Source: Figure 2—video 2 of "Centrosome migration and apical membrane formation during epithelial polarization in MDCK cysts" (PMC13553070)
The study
The authors use MDCK dog kidney epithelial cells to examine how centrosome position, delivery of apical membrane proteins and polarity regulators relate to one another as cells divide and polarize. They compare several culture conditions, including 3D Matrigel and flat culture on glass, and perturb centrosomes and polarity proteins.

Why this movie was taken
It is the adherent 2D counterpart of a 3D Matrigel movie. Otherwise untreated MDCK cells grown on a cover glass stably express PACT-mKO1 (magenta, marks centrosomes) and EGFP-Gp135 (green, an apical membrane protein also called podocalyxin). Nuclei are labelled with 500 nM SiR-DNA (blue). It is a single merged panel; the paper's matching stills are z-projections. A cell was imaged through division, 20 time points 15 min apart. The printed clock runs from about -1 h to 3 h 44 min, with 0:00 at the first frame of anaphase onset. The file repeats frames. Scale bar 10 µm.

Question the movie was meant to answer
In cells attached to glass, where are the centrosomes and Gp135 before, during and after division, and how do their positions change over time?

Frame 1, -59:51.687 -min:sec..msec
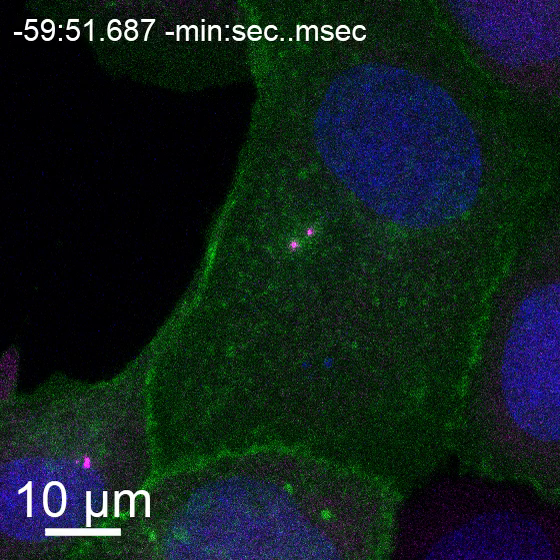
MDCK cells are kidney epithelial cells that build an apical surface, where podocalyxin (Gp135) sits, facing the lumen or the medium. In interphase the centrosome organizes most of the microtubules along which vesicles travel, and in mitosis its two copies form the spindle poles. On glass, adhesion to the substrate and to neighbours already gives the cell an up-down axis. The movie asks where PACT-marked centrosomes and Gp135 lie as such a cell divides, and whether they come together afterwards, as a comparison for cells polarizing in 3D Matrigel.

About an hour before anaphase, the central cell is still spread flat, bordering a cell-free gap on one side and neighbours on the others. Its oval, evenly stained nucleus shows no condensed chromosomes, so it is probably in G2. Two PACT foci about 2.5 µm apart sit several micrometres from the nucleus, toward the middle of the cell, which fits a duplicated pair that has not yet moved apart to make a spindle. Gp135 is spread thinly over the cell, with scattered puncta that are probably vesicles or small surface protrusions, and is stronger along parts of the free edge and cell borders. A faint Gp135 cloud, roughly twice the surrounding level, already covers both centrosomes, so a modest pericentrosomal pool is present before mitosis. The merged view cannot separate top surface from cytoplasm.

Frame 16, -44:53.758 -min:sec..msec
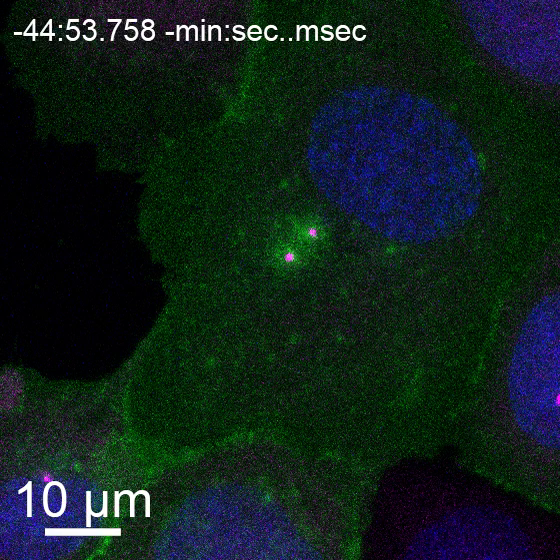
The cell appears to be entering prophase while more Gp135 collects around both centrosomes. The chromatin, evenly stained before, is now coarsely granular inside a still oval nucleus, which suggests early condensation. The PACT foci have moved from about 2.5 to 4.5 µm apart, and each now sits in a diffuse Gp135 cloud several micrometres wide, nearly three times the surrounding level instead of about twice.

Puncta elsewhere have become sparser, so Gp135 vesicles were probably carried inward along microtubules by dynein; in other cells, recycling endosomes cluster at centrosomes this way, and maturing centrosomes nucleate more microtubules. The cloud extends well beyond the PACT foci, which argues against mere signal overlap.

The free margin has also spread roughly 10 µm into the gap, as has the neighbour's, and has lost its bright Gp135 rim, so the cell has not yet rounded up. A shift in focus toward the glass could contribute to the fainter borders and fewer puncta.

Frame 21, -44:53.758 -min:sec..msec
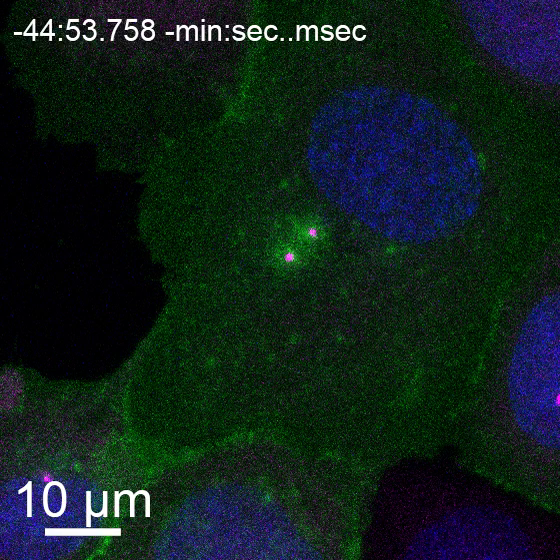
The cell has not moved on: this is the same time point shown again, with the clock still about 45 min before anaphase, so no biological time has passed. The two PACT-marked centrosomes remain about 4.5 µm apart beside the nucleus, each in its Gp135 cloud, and the lack of change says nothing about how stable that cloud is.

The repeat does support the reading of early prophase. The chromatin's fine-scale contrast is about 1.6 times that of 15 min before, while neighbouring nuclei hardly changed, so the granularity probably reflects condensation and not focus. No separate chromosomes are visible, the nucleus is still a smooth oval and the cell is still spread flat, so condensation is only beginning and very late G2 cannot be excluded. Gp135 therefore gathers around the centrosomes before any spindle has formed, which fits vesicle traffic focused by the centrosomal microtubules of a cell about to divide.

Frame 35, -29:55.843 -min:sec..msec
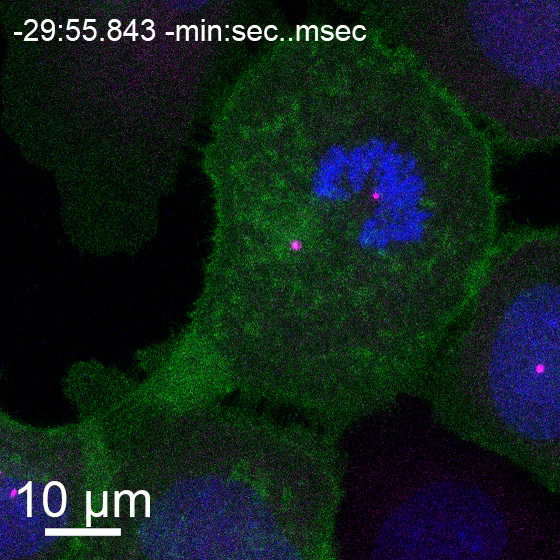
The cell has entered mitosis and is now in prometaphase. Its chromatin has condensed into a ragged horseshoe with no smooth nuclear outline, so the nuclear envelope has almost certainly broken down. The PACT-marked centrosomes have separated from about 4.5 to 12.5 µm, roughly spindle length. One sits in the hollow of the horseshoe and the other lies outside its open side, so chromosomes are probably being captured but are not yet aligned between the poles. Kinesin-5 and dynein typically drive this separation.

The tight Gp135 clouds are gone. The outer centrosome keeps a broad haze about 1.5 times the surrounding level, and the inner one has none. Gp135 is now in patches across the cell and along its rim, which fits vesicles dispersing as microtubules reorganize, though folded surface membrane could look similar. The cell is also rounding: its free edge has retracted about 9 µm, and gaps crossed by thin retraction fibres have opened beside neighbours. The paired clouds were thus lost within the 15 min in which the nucleus broke down.

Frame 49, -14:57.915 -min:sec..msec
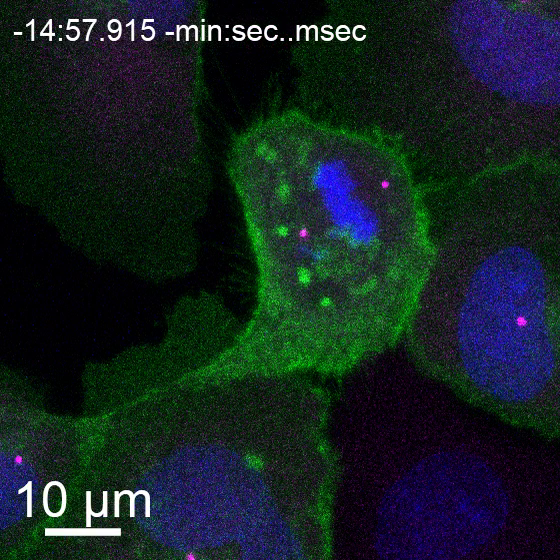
The cell has built a bipolar spindle and reached metaphase or late prometaphase: the chromosomes form a plate about 11 µm long, midway between the PACT-marked poles and nearly perpendicular to their axis. The poles remain about 12.5 µm apart, so spindle length was already set while kinetochore-microtubule forces congressed the chromosomes. Faint DNA signal near the pole facing the gap could be unaligned chromosomes, which would keep the spindle checkpoint active, or stain in vesicles.

The cell has rounded further, narrowing from about 37 to 27 µm, probably through cortical actomyosin tension and weakened substrate adhesion. Retraction fibres and a broad tail still anchor it, while neighbours spread into vacated space.

Gp135 has strengthened along the whole rim, partly because retraction concentrates membrane. Discrete puncta of 1–2 µm, probably endosomes though possibly surface folds, lie mostly on the gap-facing side, outside the spindle. Neither pole carries a Gp135 cloud, so the earlier centrosomal association has not persisted.

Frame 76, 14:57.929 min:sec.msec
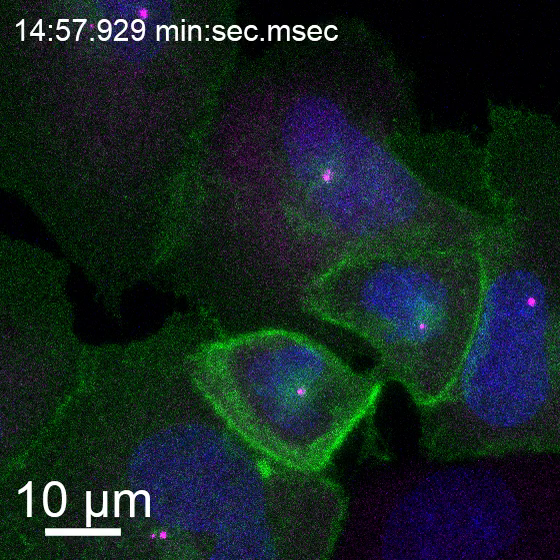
The cell has divided: cleavage was completed within about 15 min of anaphase onset. In rounding up for it, the cell drew in its free side and its chromosomes shifted about 13 µm toward the still-anchored side, while the nearest neighbour nuclei moved less than 4 µm; another neighbour advanced into the vacated space. At clock zero the PACT-marked poles had moved from 12.5 to 15 µm apart, the chromosomes were patchy rather than two clear sets, and Gp135 puncta about 2 µm wide overlay them. Two daughters now lie beside a narrow cleft, touching at a tapered point where a midbody bridge could persist. Their broader, softer chromatin suggests decondensation in re-forming nuclei (telophase/early G1).

Each daughter inherited one centrosome, now about 18 µm apart and overlying the nucleus, slightly offset toward the contact region. A diffuse Gp135 haze surrounds each, replacing the coarse mitotic puncta. Probably, interphase-like microtubules are again gathering vesicles, though Gp135 on the membrane above could contribute; a non-dividing neighbour shows a similar haze, so this is not division-specific.

Gp135 also lines most of each margin, including the cleft, with no single apical patch between sisters. The daughter on the side of the dividing cell's bright Gp135 crescent has the stronger rim, suggesting unequal inheritance.

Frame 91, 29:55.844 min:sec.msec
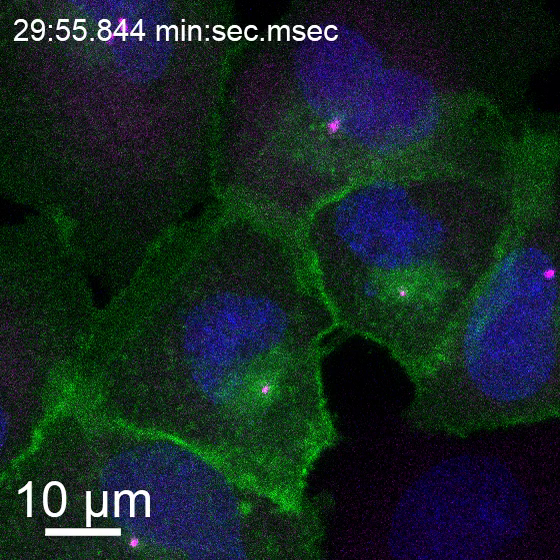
The daughters are respreading and re-forming their junction, while interphase-like organization returns around each centrosome. The cleft has largely closed into a shared Gp135-lined border, with a thin strand still spanning a slit beside a hole of bare glass at its end. The sister with the thicker mitotic rim has widened from about 25 to 35 µm and lost much of that rim, as expected when rounded-up surface membrane spreads out again.

The nuclei have moved about 7 µm farther apart, but the PACT foci only about 4 µm (18 to 22 µm), so each centrosome now sits at or just beyond its nucleus, on the sister- and hole-facing side. They have not come closer to the contact itself, still roughly 10 and 13 µm away. Each is surrounded by a stronger Gp135 cloud, two to three times the surrounding level, now extending beside the nucleus. This favours pericentrosomal vesicles, probably gathered by dynein, although membrane above could contribute. The sister border shows no dominant Gp135 patch, so no shared apical site is evident.

A small, faint DNA-positive speck now lies about 2 µm outside the other sister's nucleus; it could be a micronucleus or dye in a vesicle.

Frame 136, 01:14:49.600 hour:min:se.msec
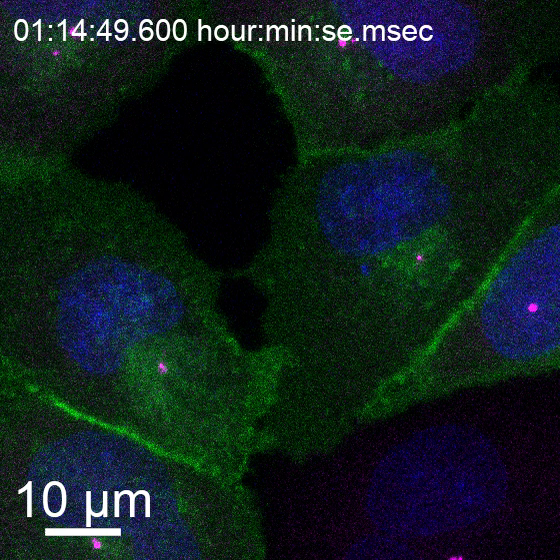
The daughters are spreading and moving apart as early G1 cells instead of building a shared apical site. Over 45 min the PACT-marked centrosomes separate steadily from 22 to 37 µm, and the nuclei keep pace (26 to 38 µm), so whole cells are moving, probably through lamellipodial traction. The re-formed sister junction does not hold. Slits crossed by thin strands open by 45-60 min, then a large cell-free hole opens among the sisters and neighbours, leaving a short contact. A Gp135-poor cell, visible by its nucleus, borders both sisters on the side away from that hole.

Each centrosome stays beside its enlarging nucleus, now about 13 and over 20 µm from the sister contact; one points away from its sister. Both keep Gp135 around them, as a broad haze in one daughter and a weaker, more punctate cloud in the other. Its excess over the surroundings, strongest at 30-45 min, has fallen by about half, perhaps as vesicles disperse to the surface or as the cells thin. Gp135 at the sister border has faded, while sharp lines persist at older neighbours. A DNA speck travelling with one nucleus could be a micronucleus.

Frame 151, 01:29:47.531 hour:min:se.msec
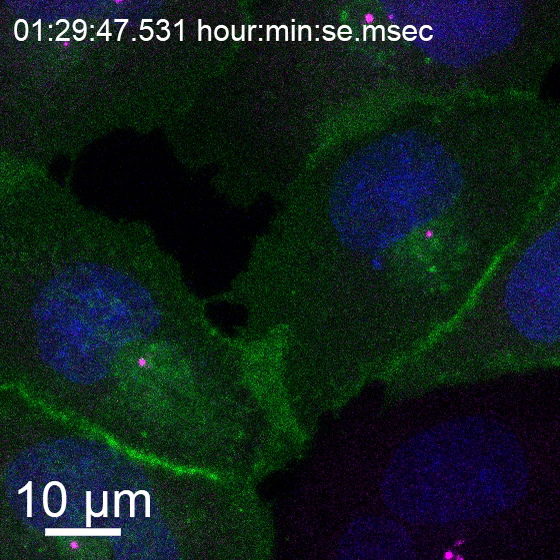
The daughters keep migrating apart, but the sheet is now starting to close around them. PACT-marked centrosomes move from 37 to 41 µm apart and nuclei from 38 to 43 µm, so each pair still travels with its cell. Both centrosomes now sit closer to the nuclear edge, with Gp135 clouds extending mainly to the side away from the nucleus. This fits a recycling or Golgi compartment beside the centrosome better than vesicles centred on it.

The cell-free hole has shrunk, mostly because neighbours advanced with ragged, probably lamellipodial edges.

At the short sister contact, Gp135 has become a brighter band about 4-6 µm wide, reversing its earlier fading there. The band is broad and diffuse, unlike the sharp lines at older borders, so overlapping or ruffled membrane is likelier than an apical patch, though delivery to the contact cannot be excluded. Neither centrosome follows it: they lie roughly 14 and 24 µm away, so Gp135 enrichment here does not require a nearby centrosome.

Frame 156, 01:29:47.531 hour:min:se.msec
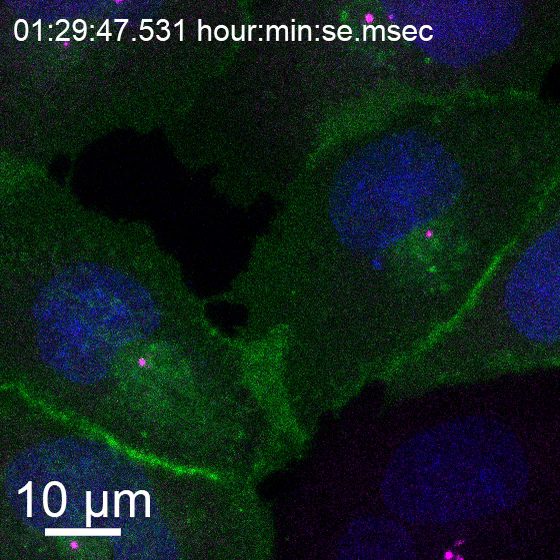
The daughters have not moved on: this is the same time point repeated, with the clock still about 1 h 30 min after anaphase. The unchanged 41 µm between PACT-marked centrosomes therefore says nothing about whether migration has slowed or the Gp135 pattern is stable.

The repeat does help in reading where Gp135 lies. The daughter with the micronucleus-like speck has a similarly broad, diffuse Gp135 band along part of its border with a non-sister neighbour, so the band at the sister contact is not unique to sisters. This supports overlapping or ruffled membrane over a shared apical site. In the other daughter, fine Gp135 mottling lies over the nucleus, probably on microvilli of the top surface, so surface membrane could add to its smooth centrosomal haze. The first daughter's discrete puncta, up to about 7 µm from its centrosome, are better candidates for vesicles.

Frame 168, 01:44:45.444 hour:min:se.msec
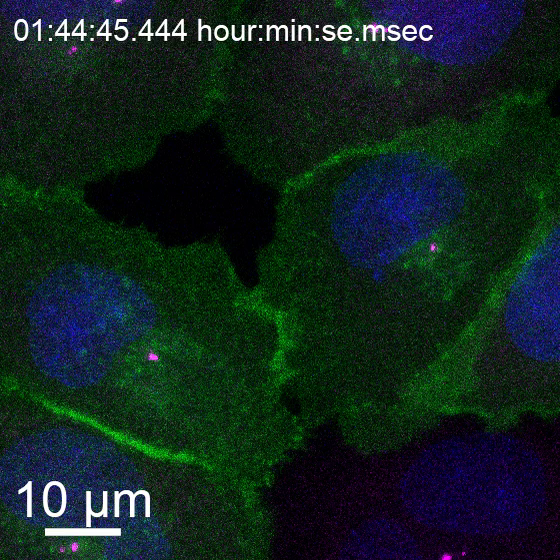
The daughters have stopped moving apart and are now remodelling their edges. Their nuclei stay about 43 µm apart and the PACT foci change only from 41 to 40 µm, so sister separation has at least paused. The daughter with the DNA speck pushes a broad margin up to about 8 µm over or into the Gp135-poor cell, probably a lamellipodium, and its nucleus and centrosome shift 2-3 µm the same way.

The sister Gp135 band has narrowed to a jagged strip about 2-3 µm wide, with a small slit just beyond it. Elsewhere on this daughter, a broad band sharpens into a line at one neighbour while a line broadens at another. Such quick interconversion supports changing membrane overlap or tilt over a stable apical patch.

The centrosomes remain beside their nuclei, about 16 and 21 µm from the sister contact. Gp135 around them is fainter but still present, so the association persists without recruiting either centrosome to the contact.

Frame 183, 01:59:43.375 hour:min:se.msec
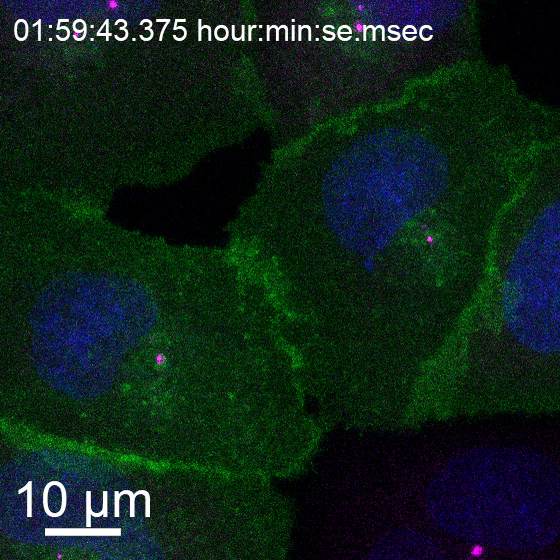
The daughters are zipping their shared contact back together rather than separating further. The notch of bare glass between them has closed, and the contact has lengthened from about 13 to 22 µm, probably as opposing lamellipodia met and formed new cadherin adhesions. Its newest part carries a broad, mottled Gp135 band, while the older part thins to a broken line ending at the persistent slit. Broad signal at the newest contact supports overlapping, ruffled membrane.

The daughter with the DNA speck has spread on its far side while its bulge toward the Gp135-poor cell retracted, so that protrusion was transient.

The PACT foci remain about 39 µm apart, each in a shallow nuclear indentation, and about 14 and 20 µm from the contact. They are slightly closer mainly because the contact extended. Gp135 around both is more punctate, favouring vesicles, with some touching one centrosome. A faint second PACT focus 1.6 µm from the other may be its partner centriole.

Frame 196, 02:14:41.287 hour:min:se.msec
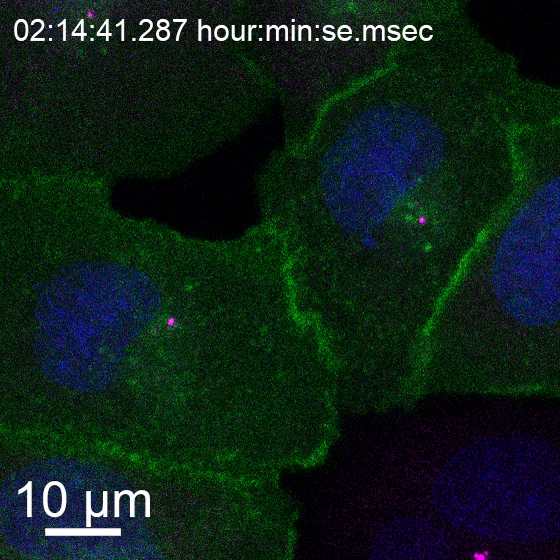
The daughters are compacting their re-formed contact and shifting it, not converging on a shared apical site. The last slit has closed, and the broad, mottled Gp135 band has narrowed to a jagged line about 2 µm wide, probably as overlapping margins resolve into a steeper junction. Borders with two neighbours sharpen too, but one beneath the other daughter broadens, so this is not uniform maturation. The contact has moved several micrometres into the DNA-speck daughter, whose hole-facing edge retracted; the hole remains open.

Nuclei stay about 43 µm apart, while the PACT foci close from 39 to 36 µm. This comes mainly from the other daughter's centrosome, which slipped about 4 µm along its nucleus, leaving most of its Gp135 haze behind. That fits a nearby compartment or overlying membrane, not vesicles clustered tightly on the centrosome. In the speck-bearing daughter, Gp135 puncta lie 2-5 µm from the centrosome, and the faint second PACT focus persists, supporting a partner centriole. Both main foci remain about 17-18 µm from the contact.

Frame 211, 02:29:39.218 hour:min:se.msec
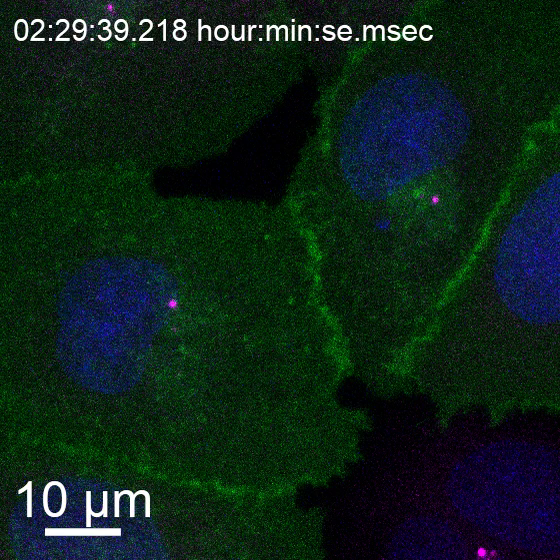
The sisters are moving as a pair relative to their neighbours, with the DNA-speck daughter leading: its nucleus shifts about 5 µm and its sister's about 2.7 µm, while two neighbouring nuclei shift little more than 1 µm or less. This looks like migration of the pair, not of the whole sheet, and not convergence on their contact. The leading daughter's hole-facing edge retracts further while its sister advances about 5 µm into the hole, shifting and narrowing it. The sister and a neighbour also push roughly 4 µm over or against the Gp135-poor cell. Scalloped edges and a rounded notch at the end of the sister contact suggest uneven adhesion there, though bulges from the Gp135-poor cell could look similar.

Nuclei separate from 43 to 45 µm and PACT foci from 36 to about 37 µm. The trailing daughter's nucleus moves up against its centrosome, leaving the Gp135 haze in and beyond the nuclear indentation. In the leading daughter, Gp135 forms a broader haze with fewer distinct puncta. Its DNA speck, which had been touching the nucleus, again lies about 2 µm from it; that fits a micronucleus but also a separate stained vesicle.

The sister contact narrows to a broken Gp135 line, with both centrosomes still about 17-20 µm away.

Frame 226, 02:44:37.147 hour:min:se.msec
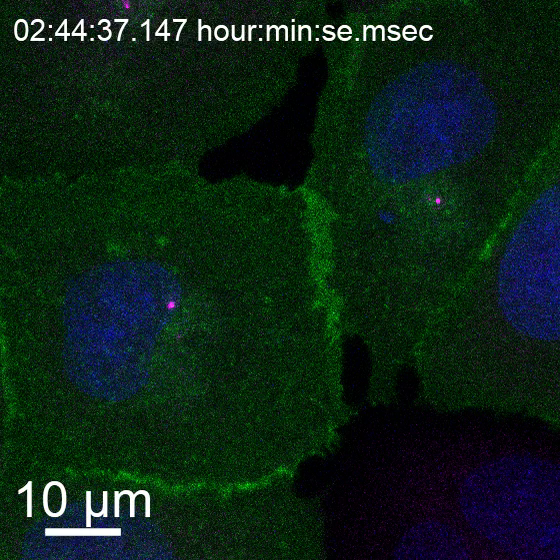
The daughters are reworking their borders again, and the leading daughter's nucleus moves without its centrosome. That nucleus shifts about 4 µm away from its sister, while its PACT focus and the micronucleus-like speck stay within about 1 µm. Nuclear separation therefore grows from about 45 to 49 µm, but the PACT foci stay about 38 µm apart. Actomyosin or microtubule motors probably moved the nucleus.

The narrowing of the sister contact reverses: Gp135 there broadens to about 3-4 µm, while a slit about 9 µm long opens farther along, probably as adhesions fail, though a bulge from the Gp135-poor cell could look similar. A smaller gap opens beside a neighbour, where the Gp135 line fades to a short segment; another border sharpens. This again favours shifting membrane overlap over apical-site formation.

Both centrosomes remain distant from the sister band, about 14 and 20 µm away. The leading daughter's Gp135 is now mostly haze with few puncta. A faint PACT focus about 4 µm from the trailing daughter's main one, weakly visible 15 min earlier, may be its partner centriole.

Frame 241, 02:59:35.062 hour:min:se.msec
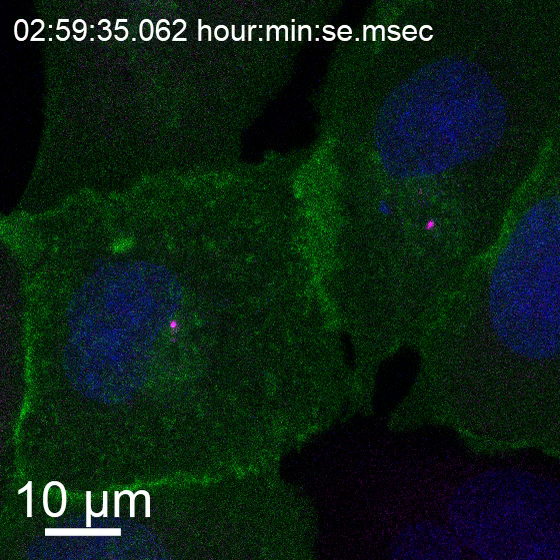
The daughters' centrosomes are now moving within otherwise nearly stationary cell bodies, while contacts around them keep turning over. The leading daughter's main PACT focus moves about 3 µm farther from its nucleus, and a faint focus left near the nuclear edge now lies about 4.5 µm away instead of about 1. In the trailing daughter the main focus slides back toward its Gp135 haze, and its faint partner is now about 2 µm away. If these are centriole pairs, they are probably only loosely tethered; in other cells, one G1 centriole roams this way.

The trailing daughter advances about 4-5 µm into the hole but draws in its opposite border, where dark space opens between neighbours. The sister contact extends at its hole end, its Gp135 band broadens to about 6 µm, and its slit nearly closes while the adjacent gap enlarges, consistent with membrane overlap. The main centrosomes remain about 12 and 20 µm from the band, so neither is positioned at it.

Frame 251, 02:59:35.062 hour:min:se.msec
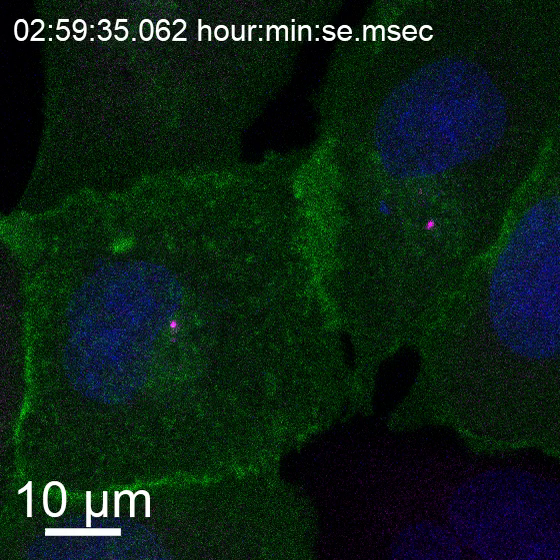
The daughters have not moved on: this is the same time point repeated, with the clock still about 3 h after anaphase. The unchanged spacing of about 37 µm between the main PACT foci therefore says nothing about whether the centrosomes have stopped moving or the contacts have stabilized.

The repeat does show how loosely Gp135 and the centrosomes are coupled. In the trailing daughter, the Gp135 haze is centred roughly 5 µm from the main focus, on the side of the faint one. In the leading daughter, a weak haze spans both foci. This fits a nearby Golgi or recycling compartment, although top-surface membrane could contribute. The trailing daughter's brightest Gp135 patch inside its borders, about 3 µm long, lies beyond its nucleus and about 12 µm from the centrosome. It is probably a surface fold or a large endosome, so local Gp135 enrichment here does not mark the centrosome.

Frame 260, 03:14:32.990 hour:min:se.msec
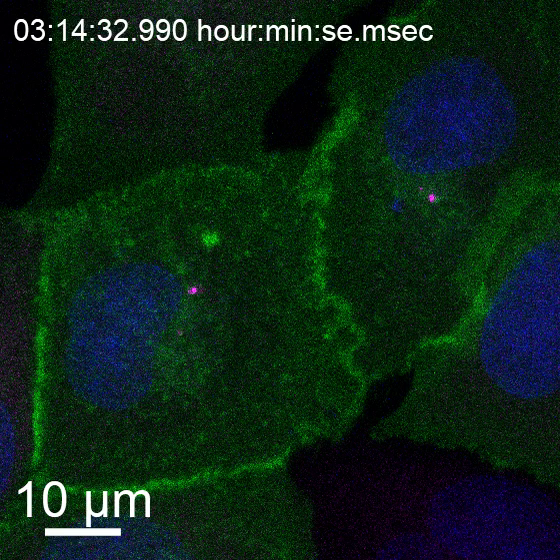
The centrosomes keep roaming inside the daughters while their shared contact tightens. In the trailing daughter, the main PACT focus slides about 5 µm along the nuclear edge, away from a Gp135 haze that stays in the nuclear indentation. Its faint partner moves only about 1 µm, so the pair widens from 2 to nearly 6 µm. In the leading daughter, the main focus returns toward the nucleus and its own pair closes from about 4.5 to 2 µm. Such opposite, reversible motion supports loosely tethered centrioles, with Gp135 not tracking the main one.

The sister contact seals its slit and extends in scallops to the narrowed gap, probably by interdigitating lamellipodia. Its broad band shrinks to a jagged 2-4 µm strip, while Gp135 along the leading daughter's opposite border both broadens and sharpens locally. The main foci, now about 34 µm apart, remain 14-17 µm from the sister contact. The trailing daughter's brightest internal Gp135 patch now lies about 7 µm from its main focus and about 12 µm from where a bright patch stood before. Faint signal was already present at the new spot and some remains at the old one, so probably one patch dimmed as another brightened.

